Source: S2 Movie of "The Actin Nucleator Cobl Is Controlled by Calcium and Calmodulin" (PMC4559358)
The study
The authors examine how Cobl, a protein that starts new actin filaments, is regulated while young neurons develop their dendritic arbors. They combine live imaging of cultured neurons with biochemistry and with tests in neurons and brain slices.

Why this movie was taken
It is part of the basic description of Cobl and actin filaments in developing dendrites, with no drug treatment mentioned. It shows a dendrite section of a primary rat hippocampal neuron, transfected at day 6 in culture and imaged at day 7. The cell expresses GFP-Cobl (green) and LifeAct-RFP, a marker of F-actin (red); overlap looks yellow to orange. Colours are inferred from the tags. There is a single merged panel from 3-D spinning disc stacks. The methods give 10 s between stacks; the printed clock runs from 0:00:00 to 0:04:01 over 25 frames. Scale bar 0.7 µm.

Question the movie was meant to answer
Where are Cobl and F-actin in the dendrite over time, and how do their signals relate to each other and to any changes in dendrite shape?

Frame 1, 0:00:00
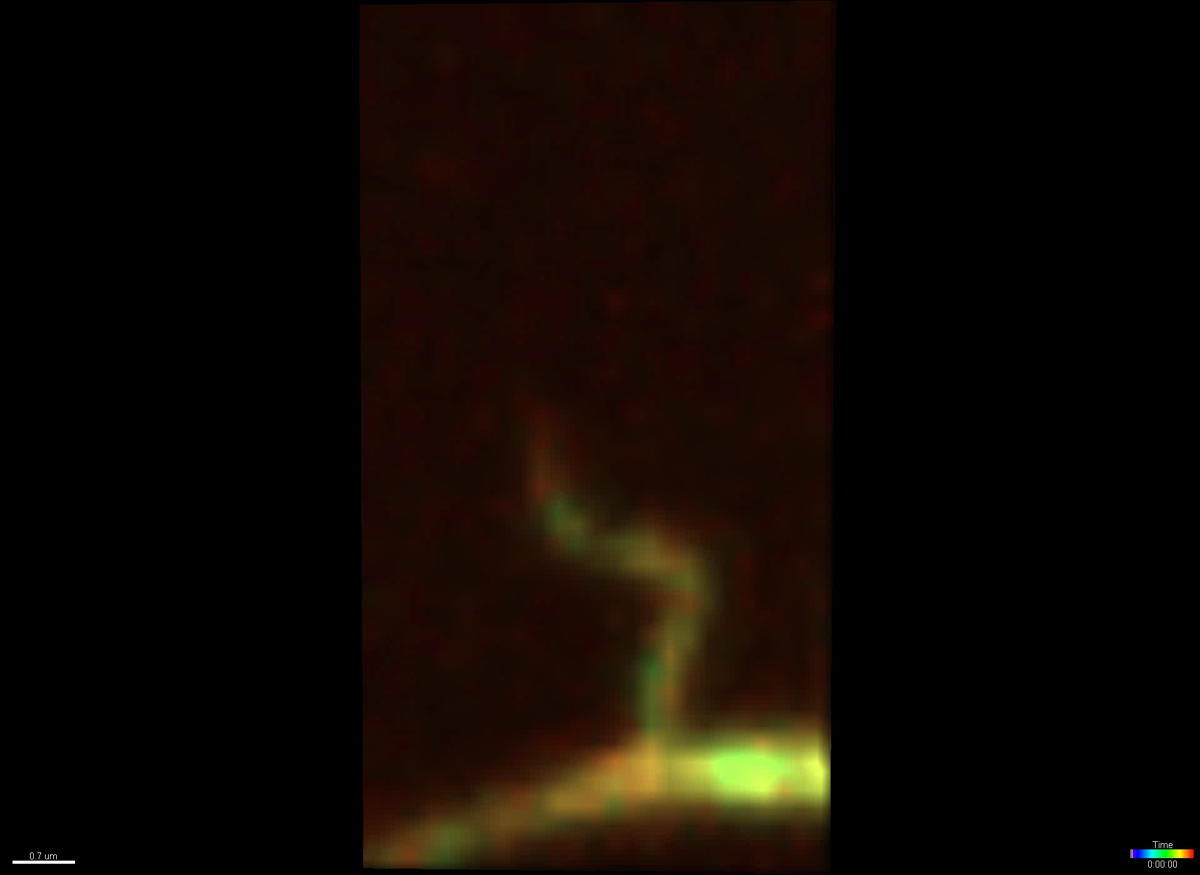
A young hippocampal neuron builds its dendritic arbor by pushing thin, actin-filled protrusions out of the dendrite shaft. In cultures of this age such protrusions extend and retract repeatedly, while a few are stabilised, gain microtubules and become branches. Actin filaments must be nucleated before they can push membrane. Cobl nucleates them with its three WH2 domains, and earlier work showed that it promotes dendritic arborization (PMC8282341). GFP-Cobl reports where the nucleator sits and LifeAct-RFP where filaments are, so the movie can test whether Cobl accumulates before, during or after F-actin and shape changes.

At the start, the shaft already carries a side protrusion roughly 5 µm long and sharply bent, so its initiation came before filming. Cobl is strongly concentrated in the shaft just beside the protrusion's base, together with F-actin, while the junction itself is relatively richer in F-actin. The greater thickness of the shaft may add to its brightness, but Cobl varies more along it than F-actin does, which suggests real local enrichment. Within the protrusion, Cobl forms patches near the base and before the last bend. The faint tip is relatively rich in F-actin, although weak Cobl reaches about as far, so the two signals differ here in proportion and not in extent. One frame cannot tell whether this tip is growing, paused or retracting.

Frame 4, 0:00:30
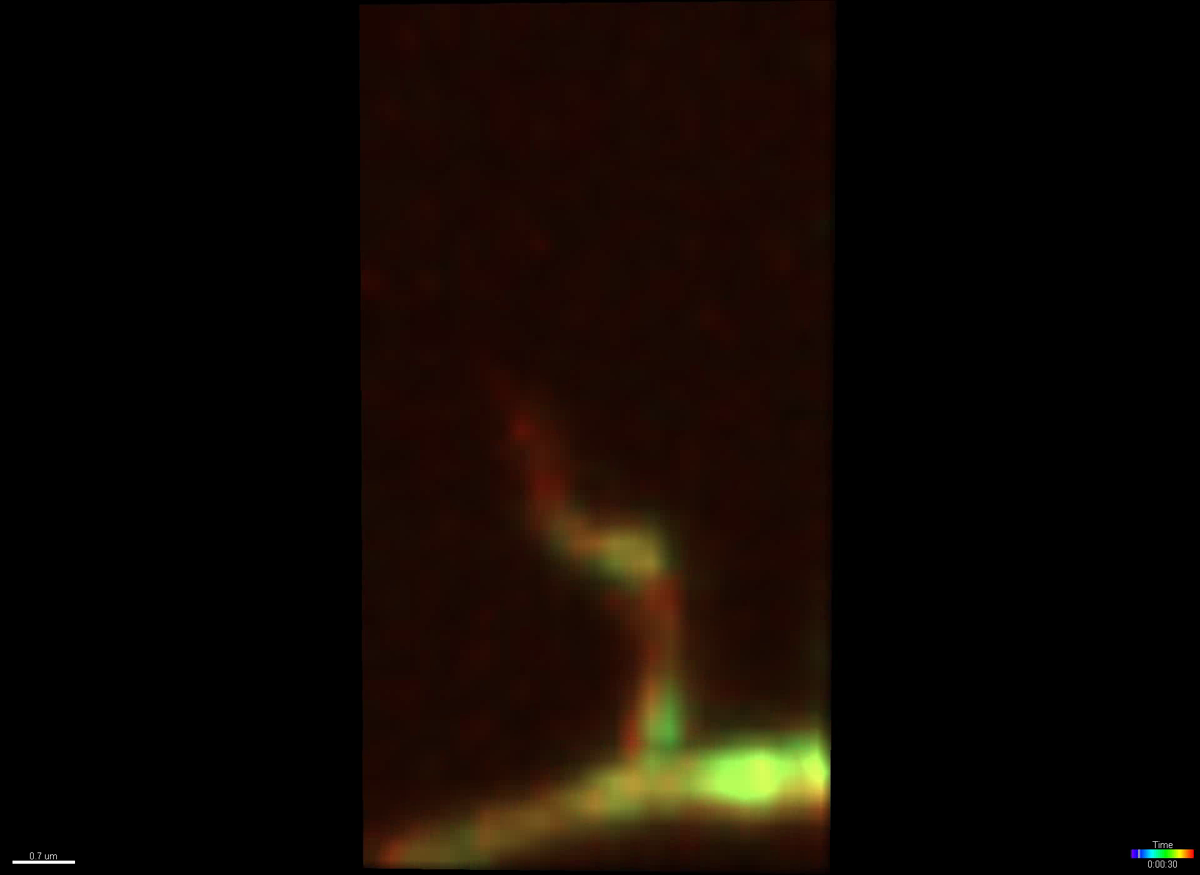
The protrusion is redistributing its Cobl within tens of seconds while its actin core persists. The Cobl patch before the last bend weakens between 10 and 20 s, yet F-actin still runs through that site and into the tip. Over the same period Cobl becomes more focused at the elbow, and by 30 s F-actin is rising there too. The patch near the base persists but is fading and settling toward the junction, and the stalk between is left showing mostly F-actin. Existing filaments therefore do not need a strong local Cobl pool over this time. Cobl may unbind, diffuse or move along the protrusion, and the frames cannot separate these.

The protrusion also flexes, its elbow shifting by about 0.4 µm, probably through actin turnover or contractile forces. The tip stays about 2.6 to 2.7 µm along the arm from the elbow, so its apparent advance is this flexing and not growth. The side-by-side Cobl and F-actin at the base could reflect motion between channel exposures. The shaft's Cobl-rich zone stays put, with no new protrusion there yet, so enrichment alone does not produce immediate outgrowth.

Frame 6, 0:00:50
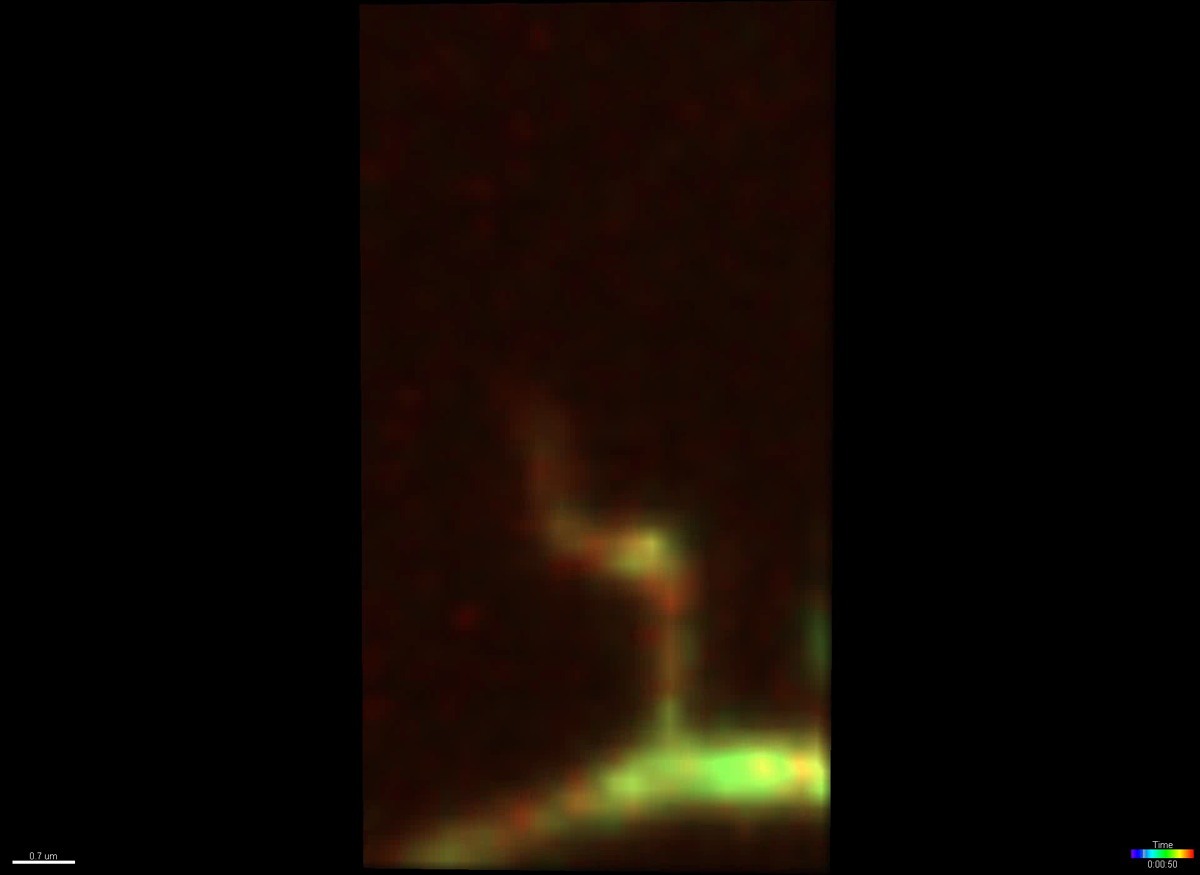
The elbow is building up both Cobl and F-actin, while the protrusion's base loses its distinct Cobl patch. At the elbow Cobl is about 75% and F-actin about 70% above their starting levels by 50 s, so this is accumulation and not just persistence. Cobl had begun to focus there before F-actin rose, which fits nucleation, though both could also be drawn in together. The base patch shrinks toward the junction by 40 s and is only a thin, mixed neck at 50 s. By then, Cobl enrichment in the shaft reaches under the junction and forms a spot on its other side. Cobl may have drained from the base into the shaft, but release in one place and recruitment in the other would look the same.

The stalk keeps its F-actin and straightens slightly. The older tip becomes more diffuse but keeps its length, and no new outgrowth has started from the elbow.

Beside the Cobl-rich shaft, at the field's edge, a weak F-actin strand is suggested at 40 s and a Cobl-rich process with F-actin is clear at 50 s. It reaches almost 2 µm from the shaft and may be a protrusion from it, but its root is largely outside the field.

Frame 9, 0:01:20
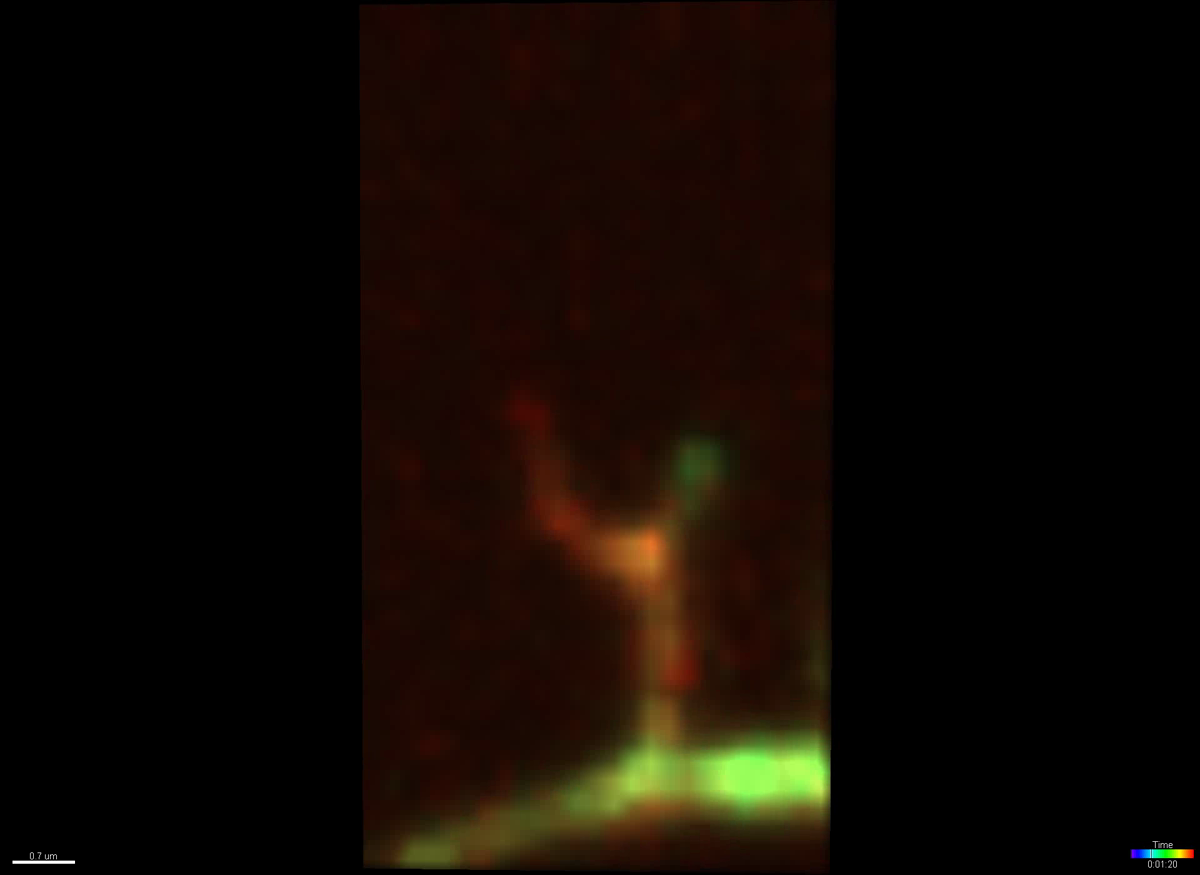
The protrusion appears to start a second arm at its elbow, turning the bend into a branch point. Elbow Cobl peaks at 1:00, when it also sits on the outer corner. Elbow F-actin peaks about 10 s later, at roughly 2.5 times its starting level, just as a faint spur emerges. By 1:20 the spur reaches about 1.5 µm with a Cobl-rich end, and both signals at the elbow have begun to fall. An actin burst at the site just before outgrowth is also seen in fly dendrites, where LifeAct roughly doubles in the minute before and another nucleator, Spire, is needed (PMC12516318). The order fits Cobl nucleating filaments that push the membrane, but one 10 s step does not prove it.

The new arm carries much less F-actin relative to Cobl than the older arm, especially at its end. Its filaments may be too sparse to detect, or Cobl may be carried or diffuse outward ahead of their build-up. Rapid movement between channel exposures could also separate the signals, and a faint existing process could have filled with Cobl.

The process beside the Cobl-rich shaft at the field's edge persists with both markers, so that part of the shaft may not be idle.

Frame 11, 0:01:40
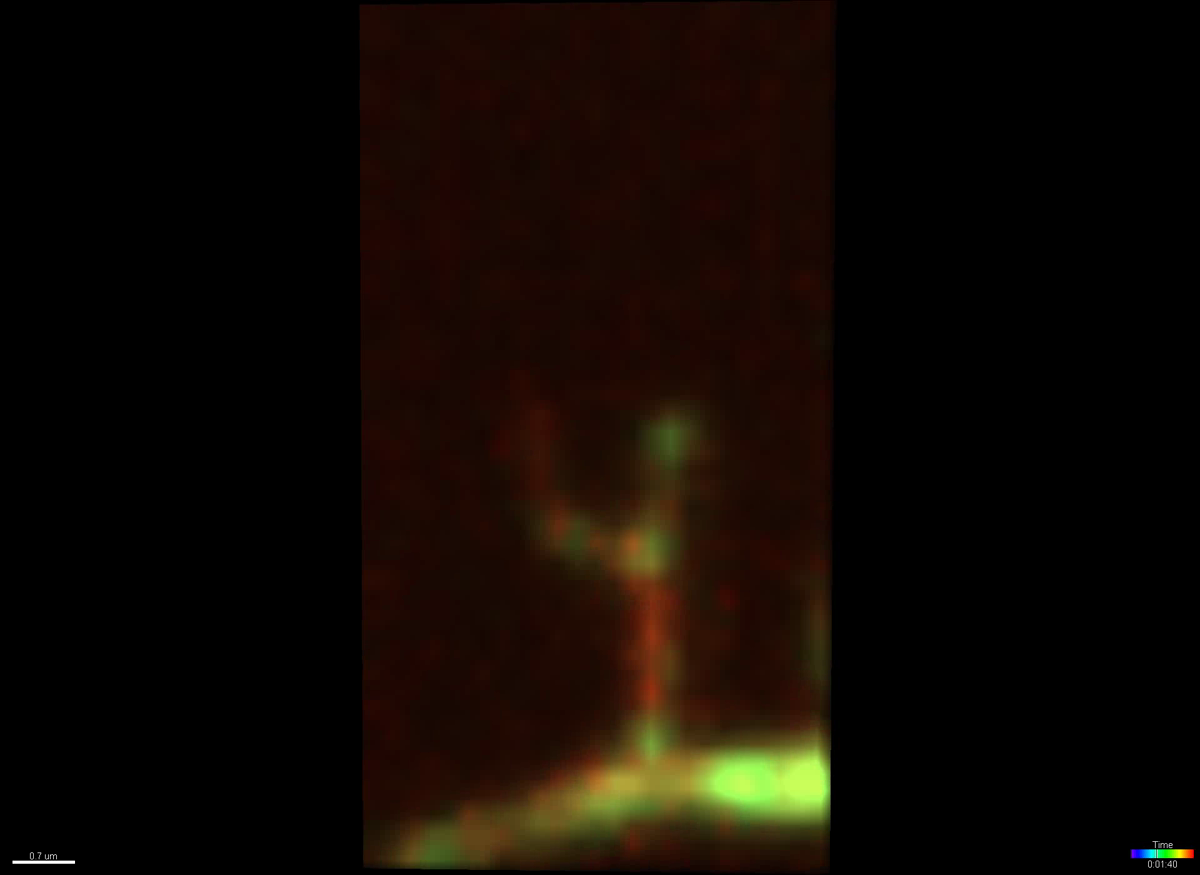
The new arm survives its first 20 s but stops lengthening, reaching about 1.7 µm by 1:30 and then swinging toward the older arm, slightly shorter by 1:40. Cobl stays at its end throughout, so tip Cobl does not by itself guarantee continued growth. A weak F-actin signal now accompanies Cobl along the arm, clearer than at 1:20, favouring a real actin-containing process.

The elbow's actin burst is over: F-actin there falls to about half its peak by 1:30 and Cobl falls with it. The older arm also dims, its distal F-actin dropping by about 40% and its tip ending 0.2 to 0.3 µm nearer the elbow, while the stalk and shaft keep theirs. Filament turnover could explain this, or competition for actin with the new arm, though movement out of focus could contribute.

The protrusion also reloads Cobl at old sites. Cobl brightens at the neck at 1:30 and remains there at 1:40, while the shaft beneath becomes slightly poorer in it. By 1:40 a patch reappears before the older arm's last bend, where one faded at 10 to 20 s. Such recurrence suggests preferred docking sites, perhaps at the membrane, that Cobl occupies transiently. The process beside the Cobl-rich shaft at the field's edge is still present.

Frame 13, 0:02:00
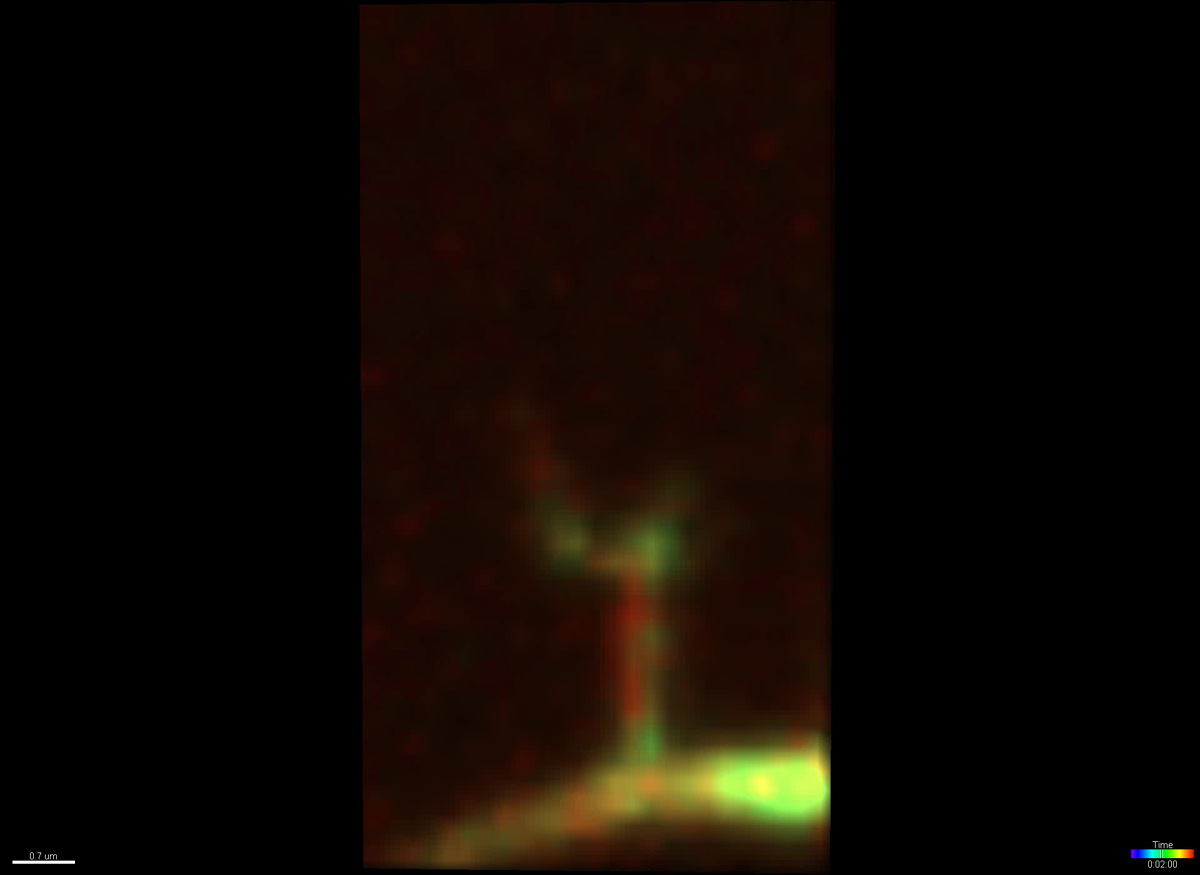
The new arm retracts about 40 s after it appeared, as exploratory protrusions in young dendrites often do. Its Cobl-rich end falls back from about 1.7 to 1 µm from the elbow's corner by 1:50. By 2:00 only a faint stub remains and Cobl has built up at the elbow. Cobl stayed at the end during the early shortening, so its presence there does not protect an arm from collapse. Probably filament disassembly and rearward pull outpaced assembly, since F-actin in this arm was always sparse and the elbow's F-actin has returned to its starting level. The Cobl may have returned to the elbow with the shrinking arm, although fresh recruitment there is possible, and tilting in depth could exaggerate the shortening.

The older arm, with its F-actin core, persists, and its recurring Cobl patch now holds for at least 20 s near the last bend without clear extension. The neck also keeps its Cobl. Cobl appears along one side of the F-actin-rich stalk, but movement between channel exposures could create that side-by-side pattern.

The process beside the Cobl-rich shaft at the field's edge also goes. Its Cobl is mostly lost at 1:50 while F-actin remains, and both are gone by 2:00, so it lasted about a minute or swung out of view.

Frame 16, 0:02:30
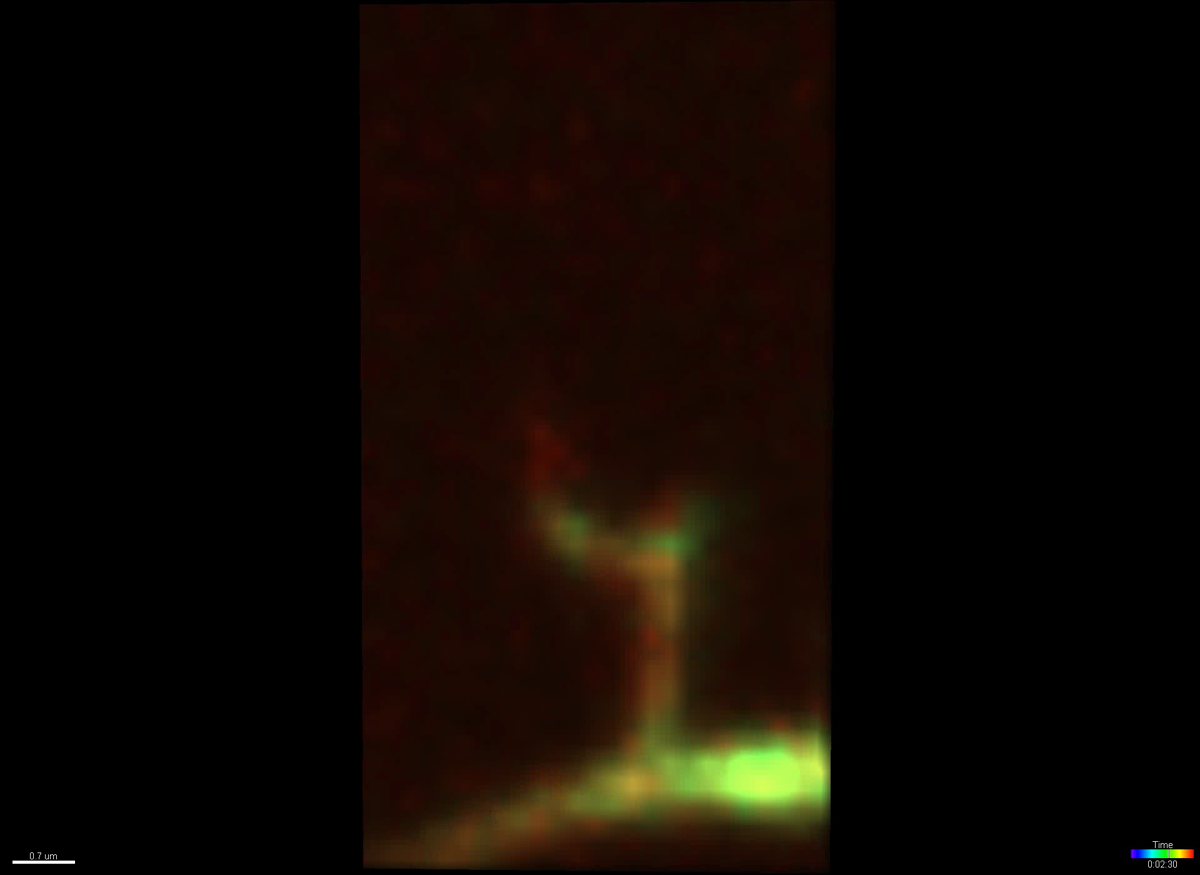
The elbow keeps trying to build its second arm: the stub reloads with F-actin instead of disappearing. The Cobl that had gathered at the elbow by 2:00 is followed at 2:10 by stronger F-actin through the elbow and stub, with Cobl now at the stub's end. This repeats the order seen at 1:00 to 1:10 and fits Cobl-driven nucleation at the same site, although Cobl could also ride out on filaments. The stub stays under about 1 µm and its F-actin thins again by 2:20, so new filaments do not guarantee extension. The earlier retraction was therefore partial, and the arm may be stalled rather than lost.

In the older arm, Cobl strengthens before the last bend at 2:10 to 2:20, then weakens as F-actin beyond it becomes clearer by 2:30. The arm does not lengthen, so this may be local filament build-up or a change in focus. In the shaft, Cobl spreads toward the junction by 2:30, possibly resupplying the neck.

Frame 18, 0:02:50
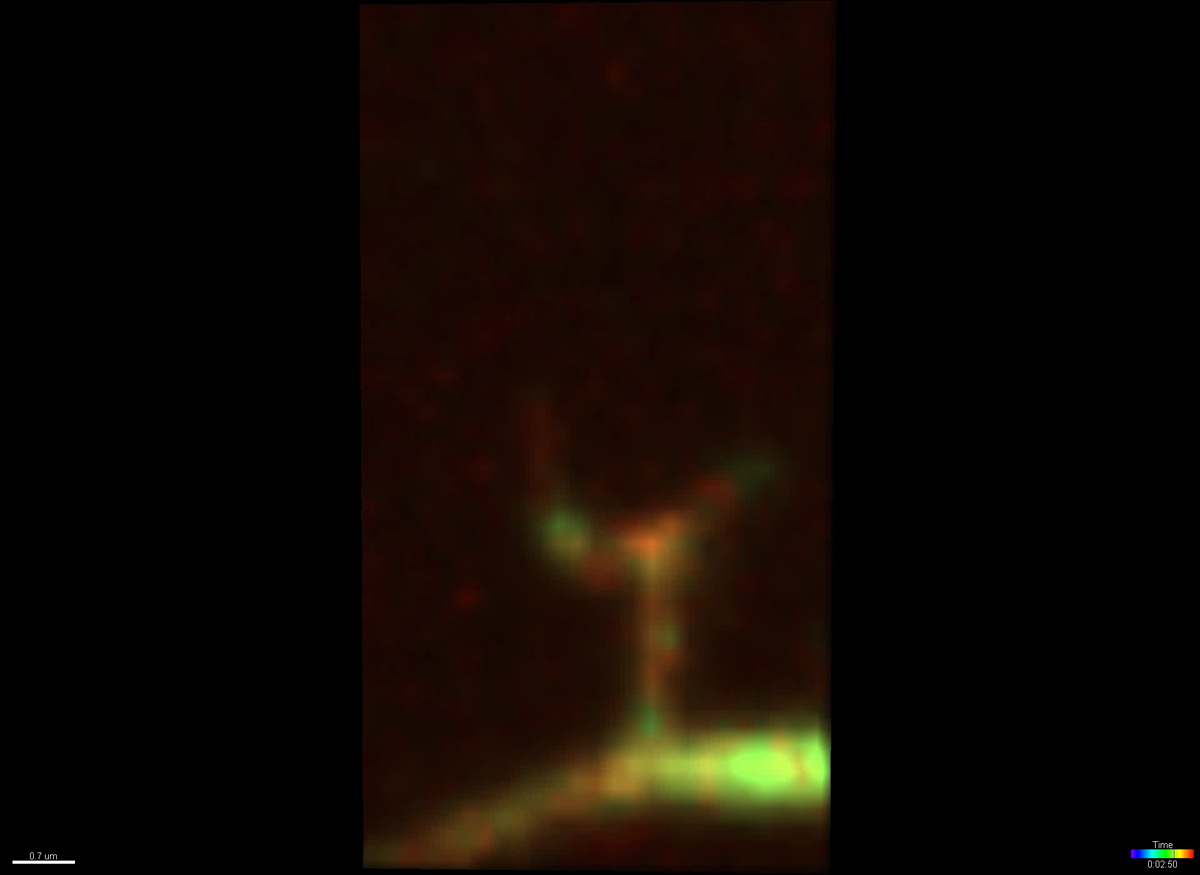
The elbow relaunches its second arm, which regains the length of its first attempt. It lengthens from a stub of about 0.7 µm to 1.2 µm at 2:40 and just over 1.6 µm at 2:50, roughly 2 to 3 µm per minute, a plausible pace for actin-driven protrusion. Cobl, on the elbow's outer corner at 2:30, is at the arm's end by 2:40 and still leads at 2:50. F-actin now forms a clearer segment behind it, with more F-actin per Cobl than the first attempt had at this length. At the elbow F-actin climbs by about 40% to 2:50 while total Cobl stays level. Cobl at the corner again comes before outgrowth, but this time no rise in elbow Cobl leads the rise in F-actin, so the first attempt's sequence is only partly repeated. Cobl already there may have become more active, or other nucleators may contribute. The regrowth supports the stub having been stalled rather than lost. Cobl may nucleate filaments near the tip or be carried out by growth; the order alone cannot decide.

The older arm does not extend, although Cobl gathers into a compact patch before its last bend, so enrichment again has site-dependent outcomes. Cobl also refocuses at the neck, with a small spot midway up the stalk at 2:50, which could be resupply from the shaft or local recruitment.

